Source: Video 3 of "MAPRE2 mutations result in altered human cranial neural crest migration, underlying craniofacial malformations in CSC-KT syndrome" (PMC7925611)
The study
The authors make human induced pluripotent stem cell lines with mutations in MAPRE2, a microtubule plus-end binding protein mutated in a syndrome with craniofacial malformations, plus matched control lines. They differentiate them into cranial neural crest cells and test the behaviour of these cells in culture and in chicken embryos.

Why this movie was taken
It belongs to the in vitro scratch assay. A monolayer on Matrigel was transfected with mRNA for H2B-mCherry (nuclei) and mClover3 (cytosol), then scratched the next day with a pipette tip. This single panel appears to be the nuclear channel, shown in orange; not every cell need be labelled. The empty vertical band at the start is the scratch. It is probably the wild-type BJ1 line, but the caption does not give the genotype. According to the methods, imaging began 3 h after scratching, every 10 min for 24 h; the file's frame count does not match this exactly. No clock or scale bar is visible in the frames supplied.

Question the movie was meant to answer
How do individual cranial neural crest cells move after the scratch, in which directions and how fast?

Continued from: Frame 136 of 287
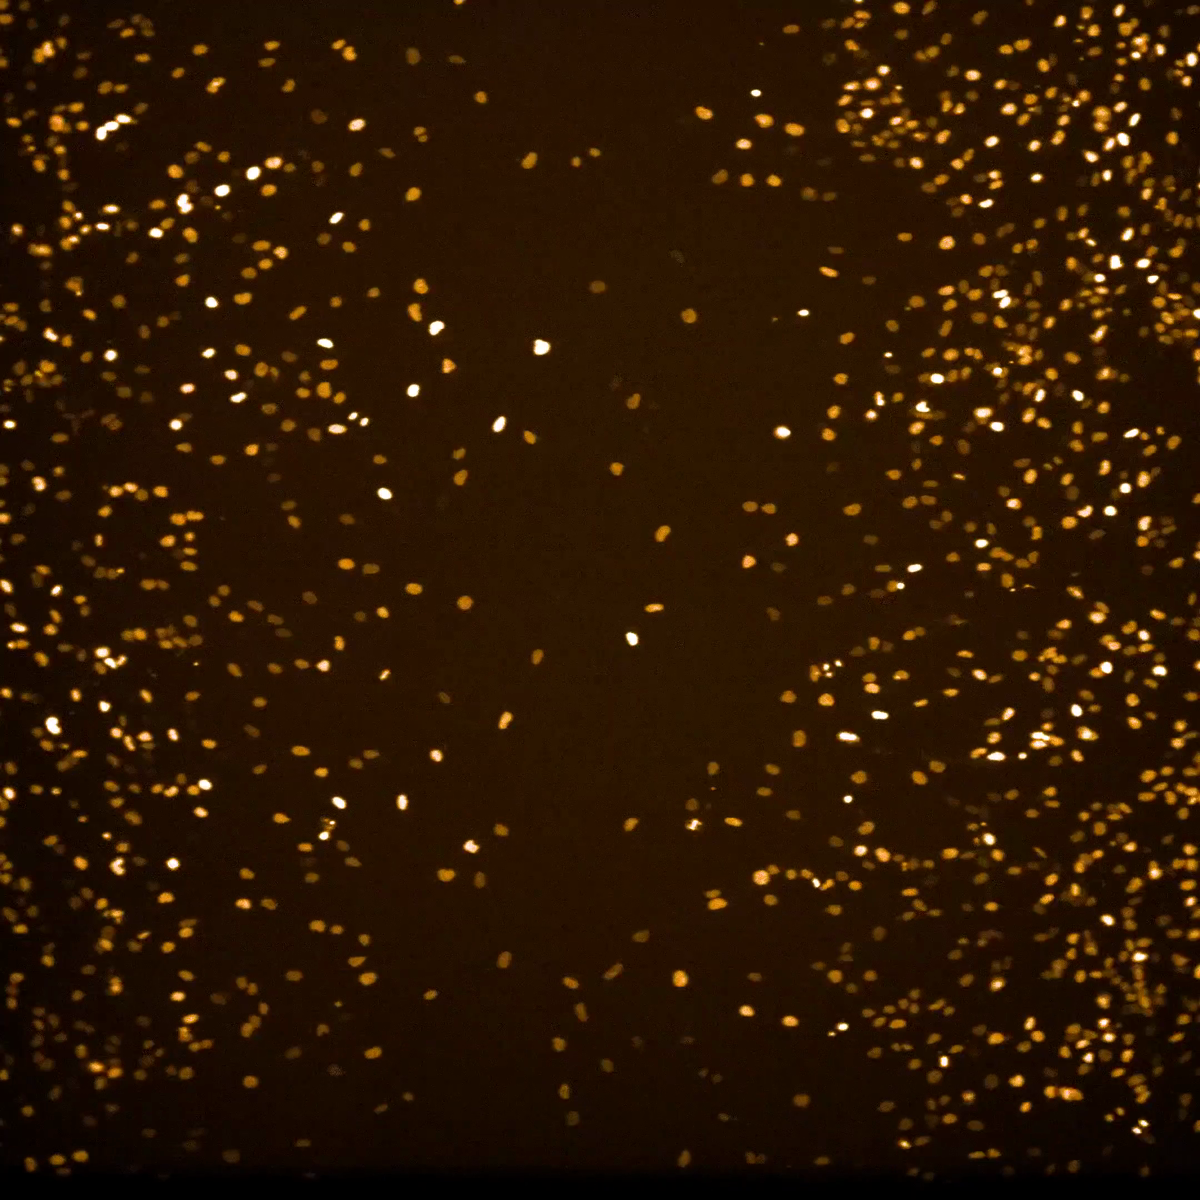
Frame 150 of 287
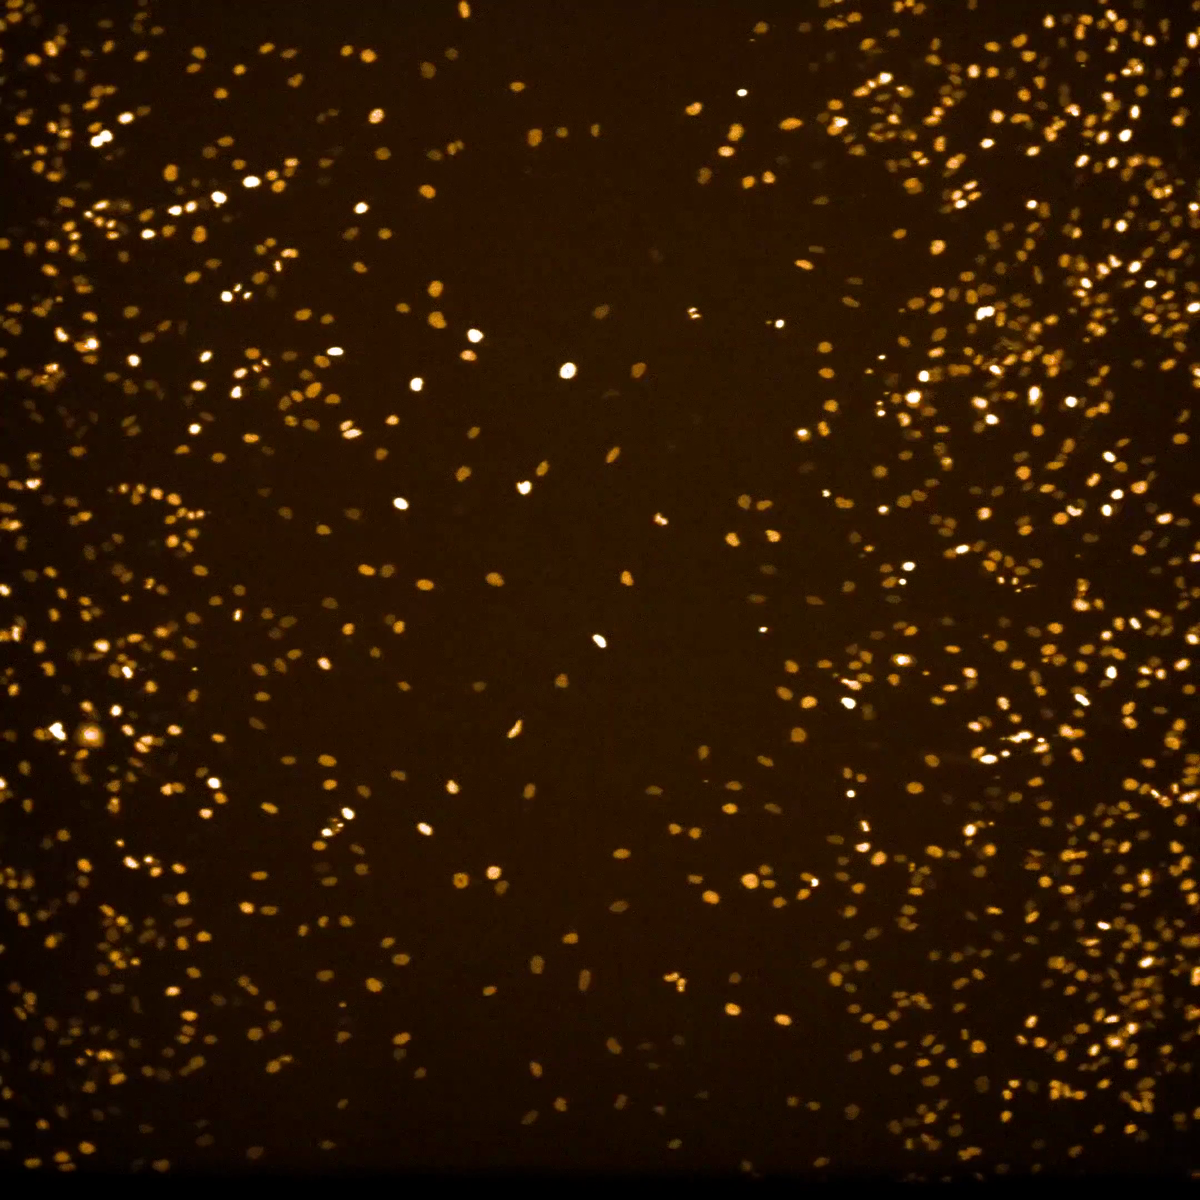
Cells well inside the gap are dividing as well as crawling. High in mid-gap, a dim nucleus hardly moves, then compacts, brightens and resolves into two small parallel bars, most likely anaphase. Lower down, a nucleus narrows into a bright, plate-like body; brightfield of this field shows that cell rounding up, so this is another mitosis and not a dying cell. Dividing cells usually round up and weaken their matrix adhesions, but here rounding becomes visible only in the last 10 to 20 minutes or so, so it explains brief stops better than long stalls.

Others keep crawling. Three separate bright cells on the sparser margin each move about two nuclear lengths obliquely into the gap, and another runs about four, mainly along it. The deepest bright leader crosses further toward the opposite side, while its follower turns mainly along the strip, reopening their spacing. Elsewhere on the denser side, a bright cell backs about one length toward a neighbour. Its surroundings carry few labelled nuclei but are already covered by unlabelled cells in brightfield, so it has little free matrix to enter.

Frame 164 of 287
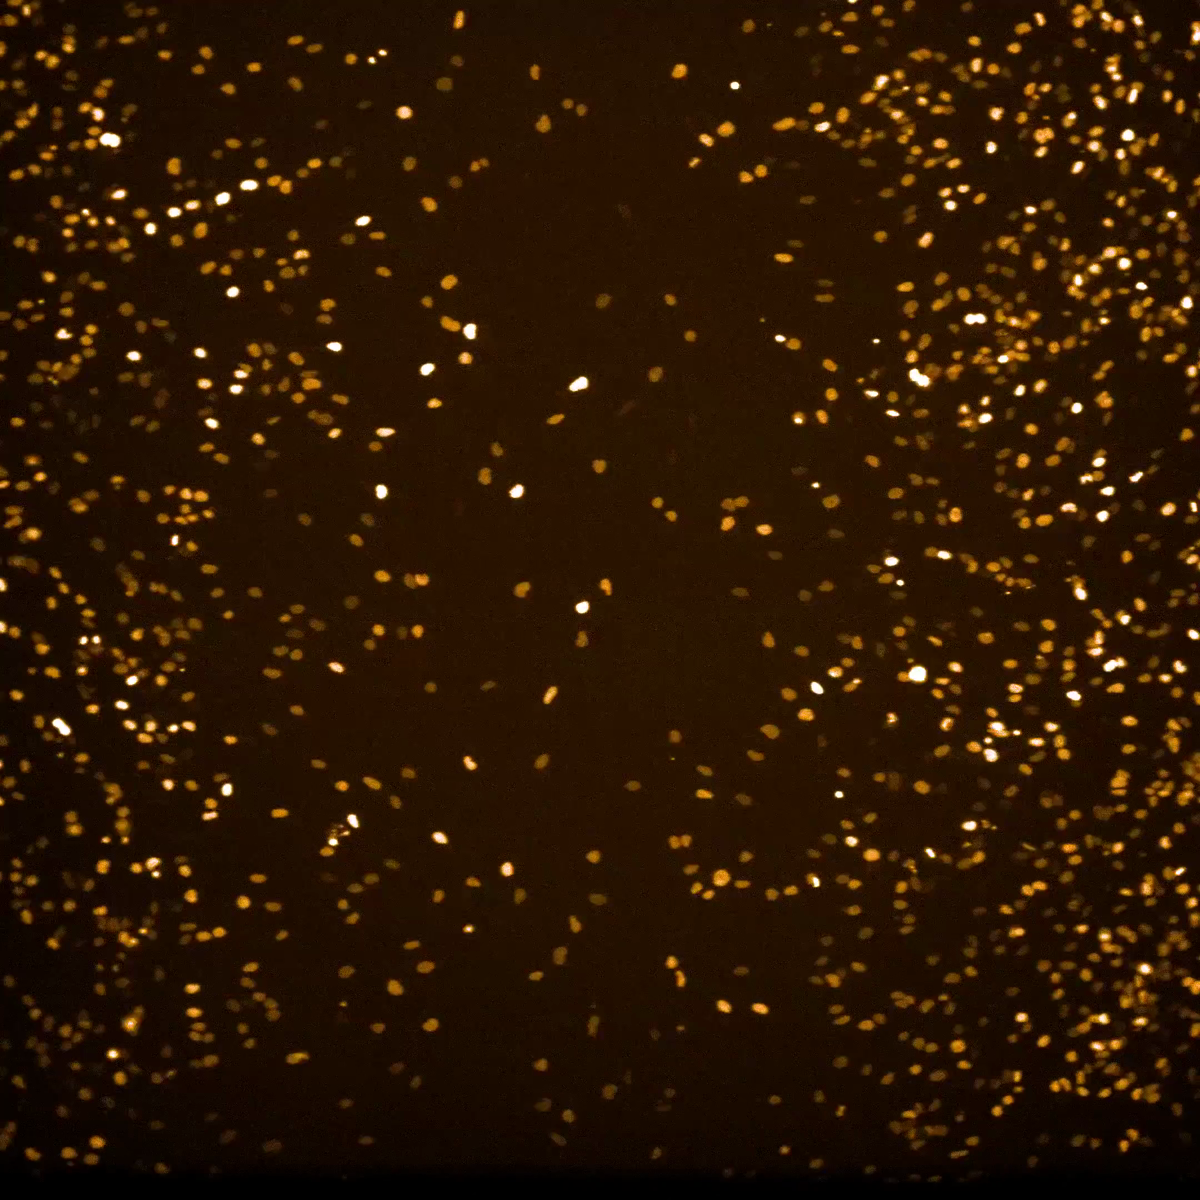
Cells dividing inside the gap are completing mitosis and returning to the migrating population. The high mid-gap pair moves apart to about three nuclear lengths as both chromatin masses dim and enlarge, fitting daughters decondensing their chromosomes and respreading. Lower in the gap, compact mitotic bodies also give way to pairs of ordinary nuclei. Near the sparser margin, a ring-shaped nucleus becomes bright and compact, then probably yields two daughters. These separations begin with the spindle, and repulsion between sisters may add to them, so spacing alone does not demonstrate contact inhibition.

Migration is uneven. The deepest bright cell from the denser margin continues obliquely toward the sparser side, mostly along the strip, and closes from about five lengths to two on a dim neighbour. Their cytosols touch in the companion movie, and neither recoils. One leader on the sparser side gains about three lengths, while others barely move or retreat slightly. The brilliant body that appears in the denser layer and jumps several lengths is probably a loose cell, not a crawler.

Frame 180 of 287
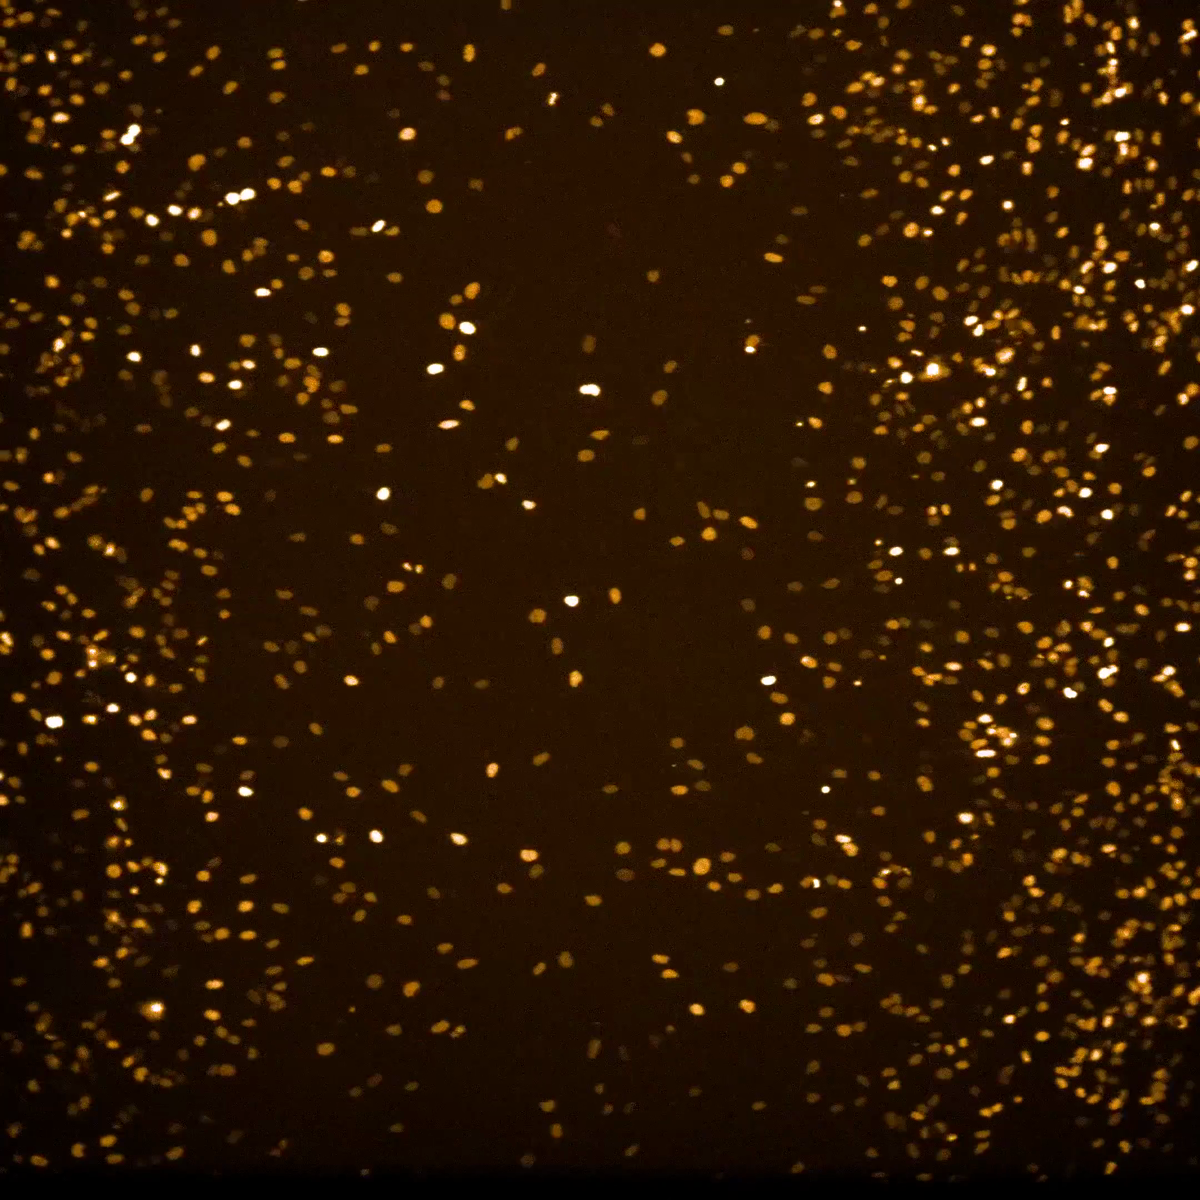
The cells still combine migration with division. The bright mid-gap cell that closed on a dim neighbour barely advances, and its nucleus stays whole throughout. Its cytosol touches its neighbours in the companion movie, so it tolerates contact without prompt recoil, and mitosis does not explain its pause. A different bright mid-gap cell, which came from the sparser side, does divide: it rounds up at about frame 168, and its chromatin resolves into two smaller bright bodies that separate to about two or three nuclear lengths.

On the denser margin, a bright leader crawls about three lengths gapward and passes a neighbour that gains only one or two. Near the sparser margin, a close bright pair spreads from roughly two lengths to four, but one of the two is the remnant of a cell that died earlier, so this is a living cell moving off, not repulsion between partners.

Several bright cells on the sparser side hardly move. Brightfield shows most of them surrounded by unlabelled cells, so crowding is the simplest explanation there. Bare matrix persists mainly in the central strip, about two fifths of which is still uncovered.

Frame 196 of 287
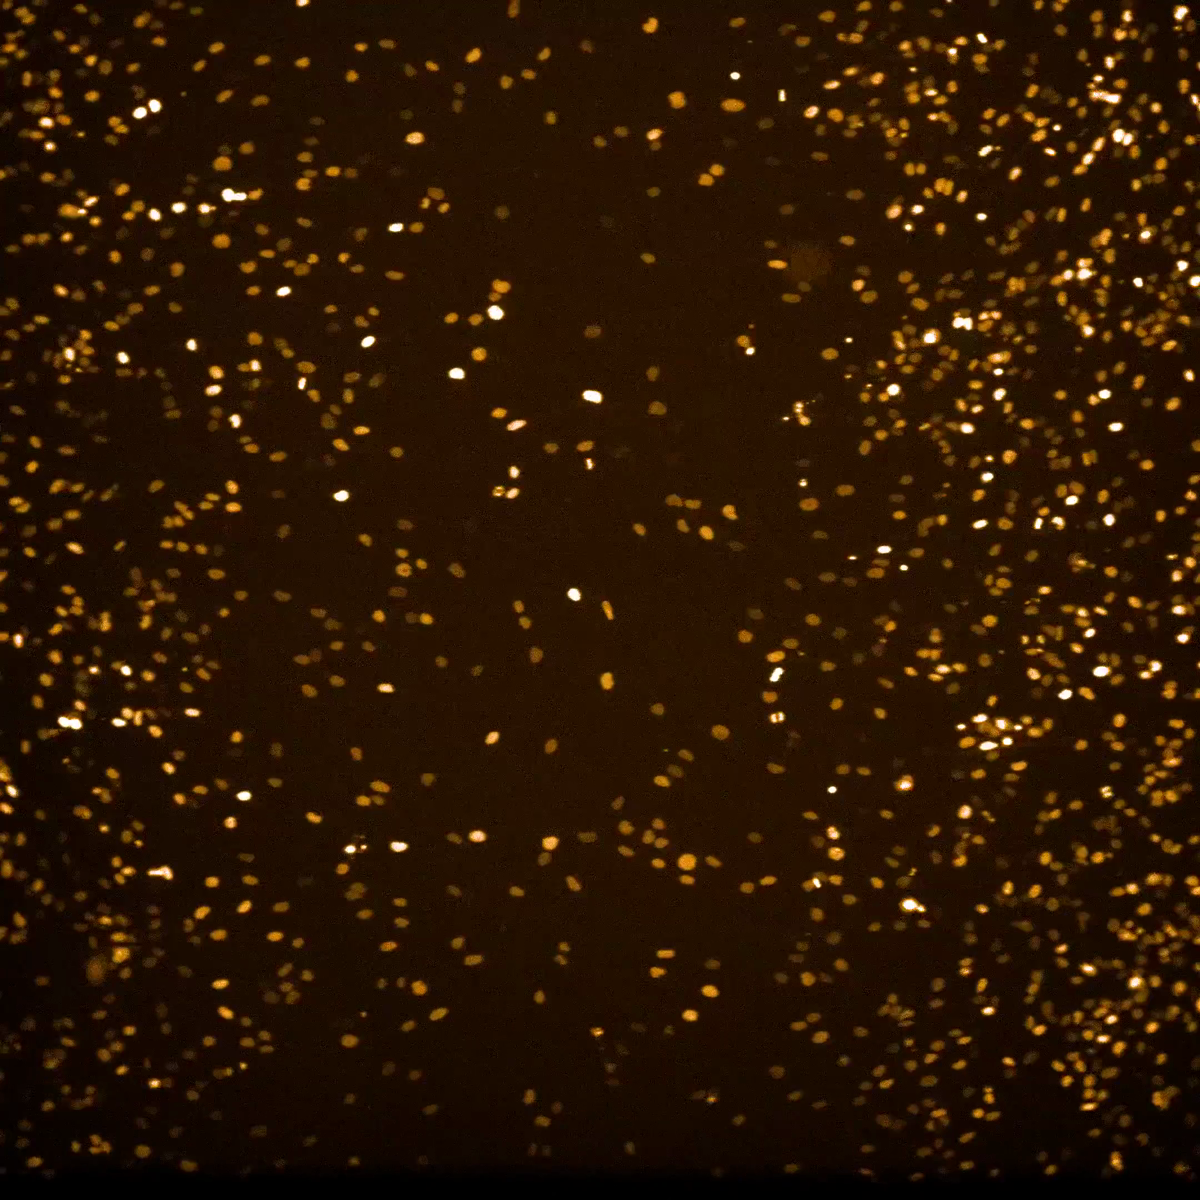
The cells are still migrating and dividing, and another now dies. Among the cells that left the denser margin, a nucleus brightens, then breaks into small, dense bodies that stay scattered in place rather than becoming two separating daughters. Brightfield of this field shows the cell breaking into dark, blebbed fragments at the same time, which makes apoptosis the likely cause. Nearby, another nucleus resolves into two short bars inside a rounded cell, anaphase.

The two daughters born in mid-gap, on the sparser side, end closer together, near a dim neighbour, so sisters do not simply keep dispersing after mitosis. Their earlier separation was therefore probably spindle-driven at least in part.

Lower on the sparser side, four strung-out bright objects each advance about one to two nuclear lengths gapward, keeping similar spacing. One of them is the remnant of the cell that died earlier, so part of this shared advance is probably passive carriage by the moving layer. Higher up, one bright cell backs steadily about three lengths toward its margin, while two bright mid-gap cells barely move. The spaces around the retreating cell look empty here but hold unlabelled cells, so it is not abandoning open matrix.

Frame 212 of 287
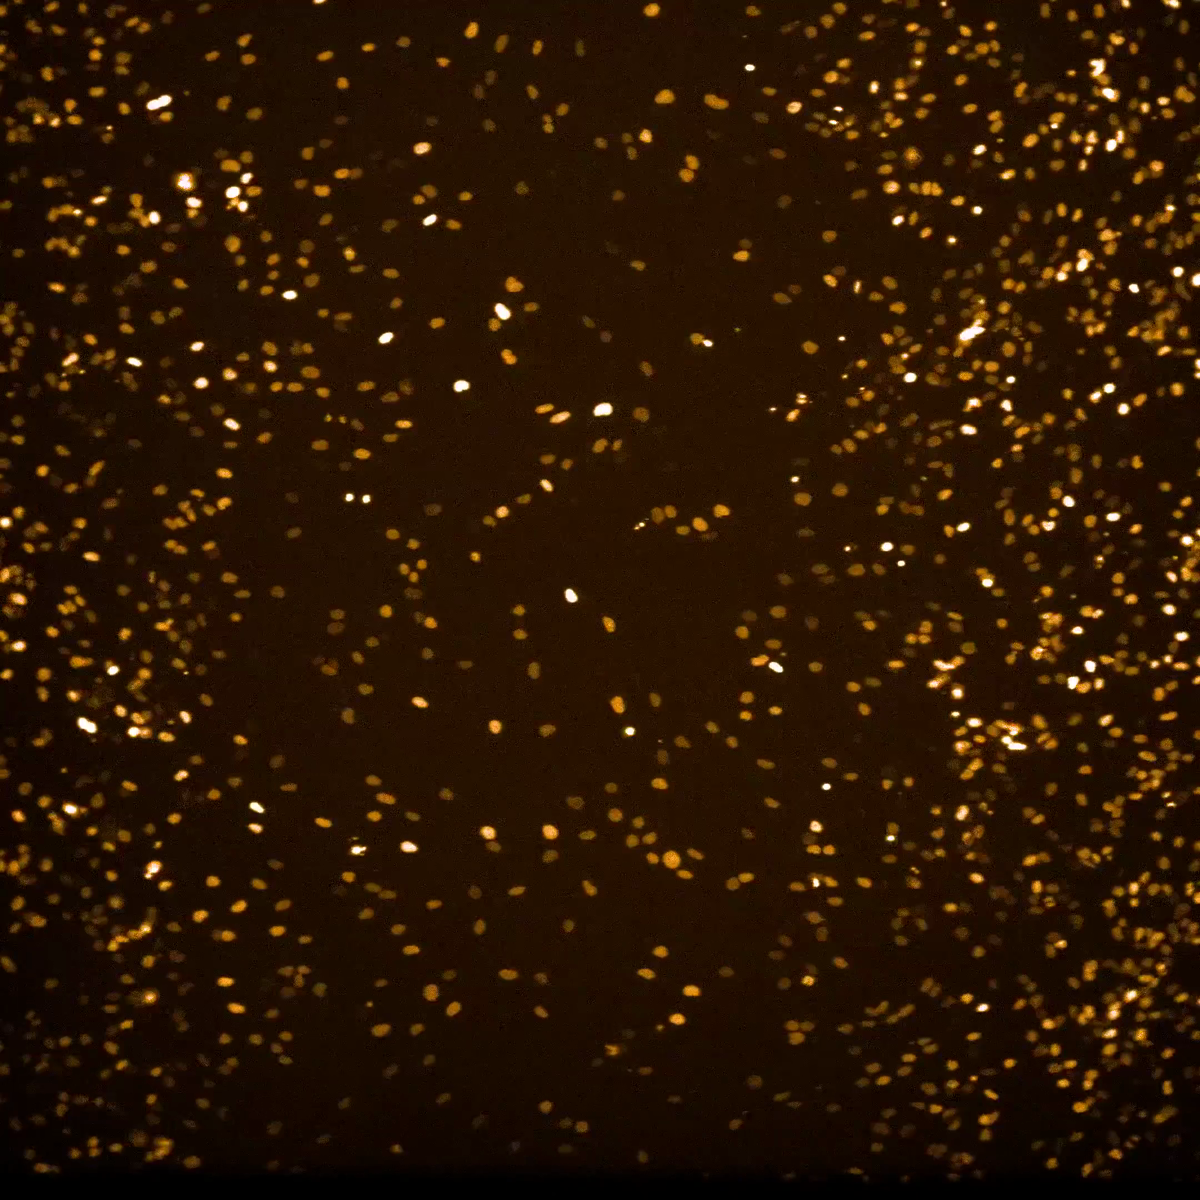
The cells keep cycling and dying among the migrants, while several of the brightest ones stay nearly still. On the sparser side, the bright cell that had backed toward its margin now rounds up and, late on, resolves into two compact daughters about a nuclear length apart; brightfield shows it surrounded by unlabelled cells. On the denser margin, the recent anaphase pair dims, and its daughters probably crawl gapward together, so sisters can keep a shared heading.

The scattered chromatin bodies ahead of that margin never reform nuclei, as expected after apoptosis. A dim mid-gap cell also shrinks, breaks into beads and leaves small bright chromatin bodies, a second death in this region. It was one of two sisters born about four hours earlier, so division inside the gap does not always add a lasting occupant.

Some cells still move well: one bright cell on the denser side steadily gains about two to three lengths, and one high on the sparser side gains about two. Yet several bright mid-gap cells shift by a length or less with intact, undivided nuclei, so mitosis does not account for every stall. In brightfield most of the gap is now covered, so contact with unseen neighbours is the likeliest brake, with weak polarity or slow adhesion turnover as alternatives.

